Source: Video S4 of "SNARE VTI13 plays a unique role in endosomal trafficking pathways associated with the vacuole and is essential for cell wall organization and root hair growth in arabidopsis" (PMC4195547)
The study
The authors examine the role of VTI13, a SNARE protein (SNAREs act in the fusion of vesicles with target membranes), in root hairs of Arabidopsis thaliana seedlings, using a vti13 mutant, GFP-tagged VTI13 and drug treatments.

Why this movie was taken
It is the vehicle (DMSO) control for a set of movies testing brefeldin A (BFA), a fungal toxin that inhibits ARF-GEFs needed for vesicle trafficking; companion movies use 10 and 50 µM BFA. A 5-day-old seedling expressing 35S:GFP-VTI13 was treated with DMSO for 10 min at room temperature and imaged live in the treatment solution by laser scanning confocal microscopy (63x oil objective). Green is GFP-VTI13; red is FM4-64, a lipophilic dye used to label the plasma membrane and internal membranes of endosomal trafficking. Single panel showing one root hair, with its tip at the left. Scale bar 5 µm. 70 frames; the frame interval is not stated and no clock is printed.

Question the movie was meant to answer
Without BFA, how are the GFP-VTI13 and FM4-64 signals distributed in a root hair, and what, if anything, do they do over time?

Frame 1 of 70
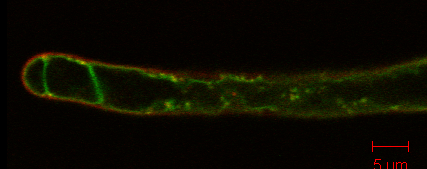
A root hair is a single tubular extension of a root epidermal cell. While it grows, secretory vesicles fuse at the tip, endocytosis retrieves membrane, and the trans-Golgi network/early endosome sorts cargo between the plasma membrane and vacuole. VTI-family SNAREs help vesicles fuse with such internal compartments, and BFA blocks ARF-GEFs needed for some of these steps. This hair received only DMSO, so it shows the distribution and movement against which BFA effects must be judged.

FM4-64 is still mostly at the plasma membrane, as expected soon after labelling, while GFP-VTI13 lies just inside it. GFP-VTI13 also lines large dark lumens and crosses the hair as two sheets near the tip that carry little FM4-64. These are probably tonoplasts separating vacuolar compartments, with thin cytoplasm between them; new cross walls are unlikely, since root hairs do not divide. Farther back, GFP-VTI13 marks clustered puncta and irregular cortical membrane. More than half of the bright puncta also carry some FM4-64, consistent with endosomes, though one frame cannot establish their identity. The apical dome lacks a thick cytoplasmic cap and vacuole-like space reaches almost to the tip, so this hair has probably slowed or stopped growing.

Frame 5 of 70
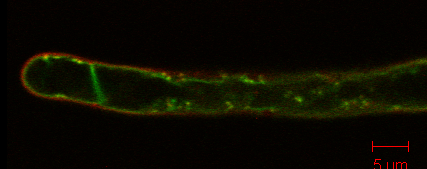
The vacuolar system near the tip is remodelling while the hair's outline stays fixed. The GFP-VTI13 sheet closest to the tip fades in place, mostly within the first two intervals, leaving a short stub at one flank. The membrane patch at its other foot slides about 1.5 µm toward the base and flattens along the cortex. The second sheet barely changes, so bleaching cannot explain the loss. Either the two tip compartments are merging as the partition opens and its membrane retracts, or the sheet has tilted or moved out of the optical section; a faint trace of it lingers where it stood, and one plane cannot tell these apart. Such rapid loss supports a flexible tonoplast fold rather than a cross wall.

Farther back, GFP-VTI13 puncta rearrange within their clusters with little net travel, probably through actin-driven motion in the thin cytoplasm. FM4-64 remains mainly at the plasma membrane, and the tip has not advanced measurably, though this interval is too short to settle whether growth has stopped.

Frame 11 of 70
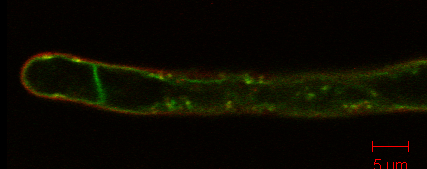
Vesicle traffic in the shank is active but uneven, as expected if organelles attach to and detach from actin tracks in a cell without BFA. A punctum carrying both GFP-VTI13 and FM4-64 lingers at the edge of a vacuolar lumen, then runs about 4-5 µm toward the hair base over the last three intervals, if it is the same punctum throughout. This pause-and-run looks like myosin-driven transport, and the double label fits an endosome or TGN-type compartment. Two nearby GFP-VTI13 puncta creep only 1-2 µm the same way, while the cluster along the opposite cortex stays put, so the cytoplasm is not streaming as one body.

At the tip, the lost partition has not returned and its stub has flattened against the cortex, which modestly favours merging of the two vacuolar compartments over a brief tilt. The second sheet persists, with only a slight shift at one edge. The tip still has not advanced, and FM4-64 remains mostly at the plasma membrane.

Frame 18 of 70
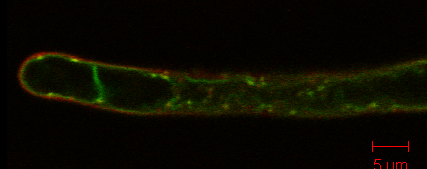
The cytoplasm in the shank is redistributing around a vacuole that otherwise holds its place. Behind the surviving sheet, the vacuolar lumen gains a sharper, rounded basal edge, where GFP-VTI13 membrane and puncta carrying some FM4-64 now span the hair. Probably a cytoplasmic bridge or another vacuole's tonoplast has moved into the optical plane. Farther back, the cortical clusters loosen and puncta spread into the hair's interior, some forming short oblique rows that suggest transport along shared actin strands or transvacuolar cytoplasm.

The surviving sheet bows slightly, and from about frame 15 a patch carrying both labels gathers at one foot. This is probably an endosome or cytoplasm collecting where tonoplast meets cortex, though its origin is unclear. The lost partition is still absent, further favouring merger over a brief tilt. The apical dome moves about 0.25 µm outward over the last two frames while the neck and shank behind it stay still, so the stage did not drift, but the step is too abrupt and small to count as growth.

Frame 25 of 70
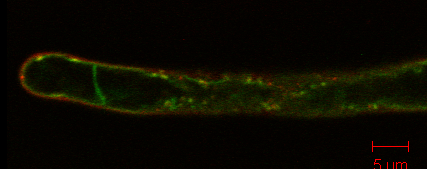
The partition between the two vacuolar compartments is losing membrane from this plane, starting at one side. The tonoplast-like sheet thins, and its upper half dims by about 40% while the hair as a whole loses only about 2%. Its lower half stays bright and its foot shifts about 0.4 µm toward the base. Over the same frames a diffuse GFP-VTI13 haze builds in the lumen just behind the sheet, probably membrane out of focus as the sheet tilts or bulges toward the base. The double-labelled patch at the foot has dispersed by frame 23, so it was probably a transient gathering of cytoplasm or endosomes rather than a fixed attachment. Farther behind, the rounded vacuolar edge becomes an oblique taper as GFP-VTI13 membrane and puncta encroach.

In the shank, a membrane strand sags inward, and from frame 24 a punctum carrying both labels sits at the bend. This could be an endosome moving along a cytoplasmic strand, with tension or actin shaping the membrane. At the apex, an FM4-64-rich spot with little GFP-VTI13 appears by frame 23 and persists; it may be a local membrane fold, an endocytic site or adhering dye. The dome keeps its small outward shift until frame 23 and then springs back while the neck stays still. That points to reversible flexing or swelling of the apex rather than growth.

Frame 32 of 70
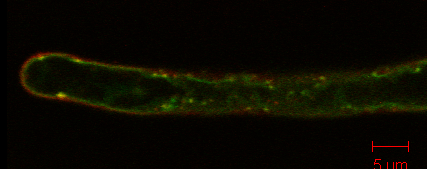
The second tonoplast-like partition now gives way, leaving one continuous vacuolar lumen in this plane from near the tip to the crowded shank. The sheet still spans the hair in frame 26, then fades from its upper attachment in frame 27, and by frame 29 only a branched stub remains at the lower foot. The stub thickens and reaches inward, ending by frame 31 in a stalked, GFP-VTI13-rich clump with a little FM4-64. In frame 32 only a blur remains, about 3 µm further toward the base, at the leading end of a fainter GFP-VTI13 arch several micrometres long.

This order suggests the partition opened on one side and its membrane and trapped cytoplasm gathered into a strand, perhaps pulled by actin or tension. That would merge the two compartments. However, the haze behind the sheet preceded the break and the arch outlasts it, so much of the partition membrane may simply have swung toward the base and out of the plane. The movie cannot yet separate these.

A double-labelled patch brightens at the cortex near the tip, perhaps gathered endosomes. The apical FM4-64 spot has dispersed, making stuck dye less likely. The tip still does not advance.

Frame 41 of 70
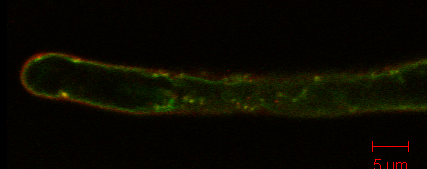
The remains of the partition are being carried toward the hair base. The faint clump left in the lumen, carrying GFP-VTI13 and a little FM4-64, travels about 4 µm basally, slowing from over 1 µm to a fraction of that per frame as it nears the vacuole's basal edge, where it lingers. Behind it, the diffuse GFP-VTI13 arch shifts the same way: haze thins near the partition's old site and thickens at the basal edge. Membrane and trapped cytoplasm are probably being drawn into the shank by tension or actomyosin, largely outside the plane of focus, so the partition's membrane has not vanished. Neither partition returns, but this could mean merged compartments or a boundary displaced above or below the section. GFP-VTI13 membrane at the edge also spreads from a compact cluster into a curved boundary, probably folded tonoplast with adjacent cytoplasm.

In the shank, puncta line up obliquely and by frame 41 some join a short strand, suggesting a shared actin track. A nearby FM4-64 punctum with little GFP-VTI13 barely moves, so the two labels do not mark identical compartments. The tip does not advance, and the double-labelled patch near it persists.

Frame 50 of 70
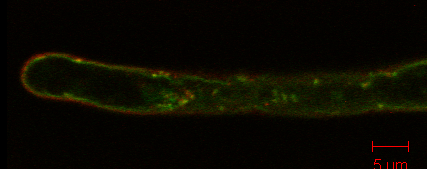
Endosome-like compartments are gathering beside the vacuole's basal edge. Two puncta already there, carrying GFP-VTI13 and FM4-64, hold position until about frame 45. More FM4-64-rich material then appears next to them, and by frame 50 they form a curved cluster against the GFP-VTI13-rich membrane. They may be collecting in a pocket of cytoplasm or docking at the vacuole, but I see no fusion. GFP-VTI13 haze also concentrates at this edge while the lumen in front clears, so the last partition remains have probably joined the membrane here. The long tonoplast-like strand along the opposite cortex still carries little FM4-64, consistent with dye held in endosomes; in other plant cells the tonoplast is labelled late.

The double-labelled patch near the tip breaks up over frames 43-44 and is almost gone by frame 50, so it was another transient gathering. In the shank, traffic turns toward the tip: a cortical punctum carrying both labels runs about 4 µm over frames 46-50, the FM4-64 punctum with little GFP-VTI13 creeps about 1.5 µm, and the short strand loosens into puncta that begin to follow. Endosomes therefore cluster without BFA too, so a loose cluster alone would not demonstrate a BFA effect. The tip does not advance.

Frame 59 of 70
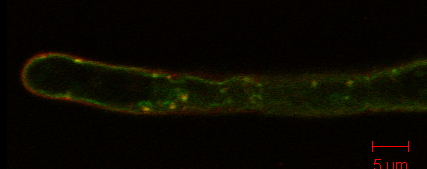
The cluster beside the vacuole's basal edge loosens, so this gathering of endosomes is at least partly reversible without BFA. The cluster rounds up by frame 53 and then resolves into three brighter puncta carrying both GFP-VTI13 and FM4-64. From about frame 56, the one closest to the tip runs roughly 2.5 µm toward the tip along the cortex. Its neighbour creeps less than 1 µm and the third stays put while becoming more compact. Such independent motion suggests separate carriers attaching to actin, rather than the vacuole edge shifting as a whole. In other plant cells BFA gathers TGN markers and FM4-64 into large compartments that disperse after washout [PMC4180857], so persistence may be a better test than clustering alone.

In mid-shank, the loose group of GFP-VTI13 puncta drifts about 3-5 µm toward the tip, and the FM4-64 punctum with little GFP-VTI13 goes the same way, about 3 µm by frame 57. Unlike compartments moving together suggests a shared actin track or a local stream of cytoplasm. The stream is not general: farther back, one double-labelled punctum moves about 2 µm tipward by frame 53 and then stalls, while another holds still. The adjoining tonoplast-like strand develops a sharper inward bend. Its FM4-64 label remains weak, and the tip does not advance.

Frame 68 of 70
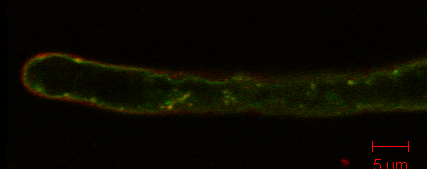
Carriers beside the vacuole now split between fast transport and tethering. The double-labelled punctum that had set off tipward runs about 7 µm further along the cortex by frame 63, speeding up from roughly 1 to over 2 µm per frame, then stops abruptly and stays near the cortex. This is probably a myosin-driven endosome or TGN-type carrier that detached from its track or was captured there. Its two former neighbours do not follow. They draw into a short oblique band by frame 65, beside a GFP-VTI13 patch with little FM4-64, perhaps held along an actin strand or tonoplast fold.

Nearer the tip, a second double-labelled punctum separates from a cortical patch around frame 60 and reaches the apical flank by frame 64, a run of about 3 µm. From frame 63 an arc of GFP-VTI13 lifts off the apical plasma membrane beside it, and both blur into GFP-VTI13-rich material. A little cytoplasm is probably collecting between tonoplast and apex, but the tip does not advance.

The tipward drift in mid-shank ends by about frame 62, when its GFP-VTI13 puncta stop beside the bend in the tonoplast-like strand. Along that cortex the strand pulls further inward, leaving FM4-64 at the plasma membrane and showing the two membranes separately. Basal puncta barely move.

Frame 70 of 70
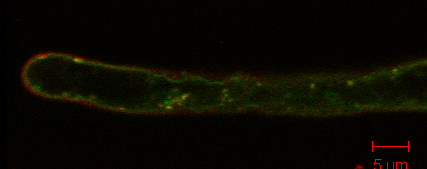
Membrane is collecting along one cortex near the tip, while most of the endosomal system holds still. Two double-labelled puncta there, one probably the carrier that ran tipward earlier, lose their sharp outlines in frame 69, and a GFP-VTI13-rich patch with little FM4-64 thickens between them by frame 70. A small pocket of cytoplasm may be forming between tonoplast and plasma membrane, but the puncta could also be leaving the optical plane, so this is not evidence of fusion. On the opposite flank, a double-labelled punctum stays put.

Beside the vacuole, the oblique band of endosomes loosens slightly and its GFP-VTI13-rich neighbour remains, consistent with continued tethering. The tip has not advanced.

Without BFA, then, FM4-64 remains prominent at the plasma membrane while GFP-VTI13 marks tonoplast-like membrane and puncta, many shared with FM4-64. These compartments keep moving, clustering and dispersing. Neither lost partition has returned, but membrane of the second appeared to persist out of focus, so vacuolar merger remains possible rather than shown.

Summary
A root hair's thin cytoplasm surrounds a large vacuole, while actin-based transport is known to move endosomes and Golgi-derived carriers through it. Here, GFP-VTI13 marked tonoplast-like membrane and puncta; FM4-64 marked mainly the plasma membrane, plus many of those puncta. This fits other reports placing VTI13 at the Golgi, TGN/early endosome and vacuole membrane of root hairs [PMC8964185]. With no printed clock, times are frame numbers.

In frame 1, two GFP-VTI13 sheets divided the vacuolar space near the tip. The one closest to the tip was lost by frame 5. The second dimmed from one side, gave way over frames 27-29, and left a clump and a diffuse arch that drifted toward the base by about frame 41. A haze behind the sheet had built up before the break, so the compartments may have merged or the partition may have swung out of the optical plane.

Puncta moved independently, pausing, running or clustering. Endosome-like puncta gathered at the vacuole's basal edge by frame 50 and loosened by frame 59. One then ran tipward until about frame 63. In mid-shank a group of puncta drifted several micrometres tipward over frames 47-62. The apex flexed outward by about 0.3 µm over frames 17-23 and returned, with no net advance, so this describes trafficking in a slowed or non-growing hair.

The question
The movie answers the question partly. Without BFA, GFP-VTI13 lines the vacuole and marks mobile puncta, whereas FM4-64 outlines the cell and labels only some internal compartments (frames 1, 18 and 70). Roughly 60% of bright GFP-VTI13 puncta carry FM4-64, well above chance, from the first frames to the last, while others carry mainly one label, so overlap is incomplete and steady. The puncta move, cluster and partly disperse rather than collapsing into one aggregate (frames 41-70), while the tonoplast-like membrane remodels (frames 1-5 and 18-41). One optical plane of one hair cannot identify the compartments, prove fusion or give rates without the frame interval. Whether BFA changes this pattern requires the companion movies.

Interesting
First, two tonoplast-like partitions disappear and neither returns (frames 1-5 and 26-32). This could be vacuole fusion in a maturing hair; the related SNARE VTI11 acts in vacuole fusion [PMC5181587], so VTI13 might too. Against this, haze behind the second sheet suggests that its membrane persists out of focus. Confidence in merger is low to moderate, and in VTI13's role low. Fast z-stacks with a separate tonoplast marker and a lumenal dye would test merger; comparing vti13 hairs would test the role.

Second, double-labelled puncta gather beside the vacuole, then one leaves along the cortex while its neighbours stay (frames 45-68). They may be TGN or late endosomes tethered by actin or the tonoplast. The behaviour is fairly clear, the cause speculative. Compartment markers, an actin reporter and latrunculin B would help.

Third, GFP-VTI13 puncta and an FM4-64 punctum with little GFP-VTI13 drift tipward together in mid-shank while some puncta farther back hold still (frames 47-59). This could be a local cytoplasmic stream or a shared actin track. The drift is clear, the mechanism is not. Imaging an actin reporter together with an inert cytoplasmic tracer would separate flow from motor transport.

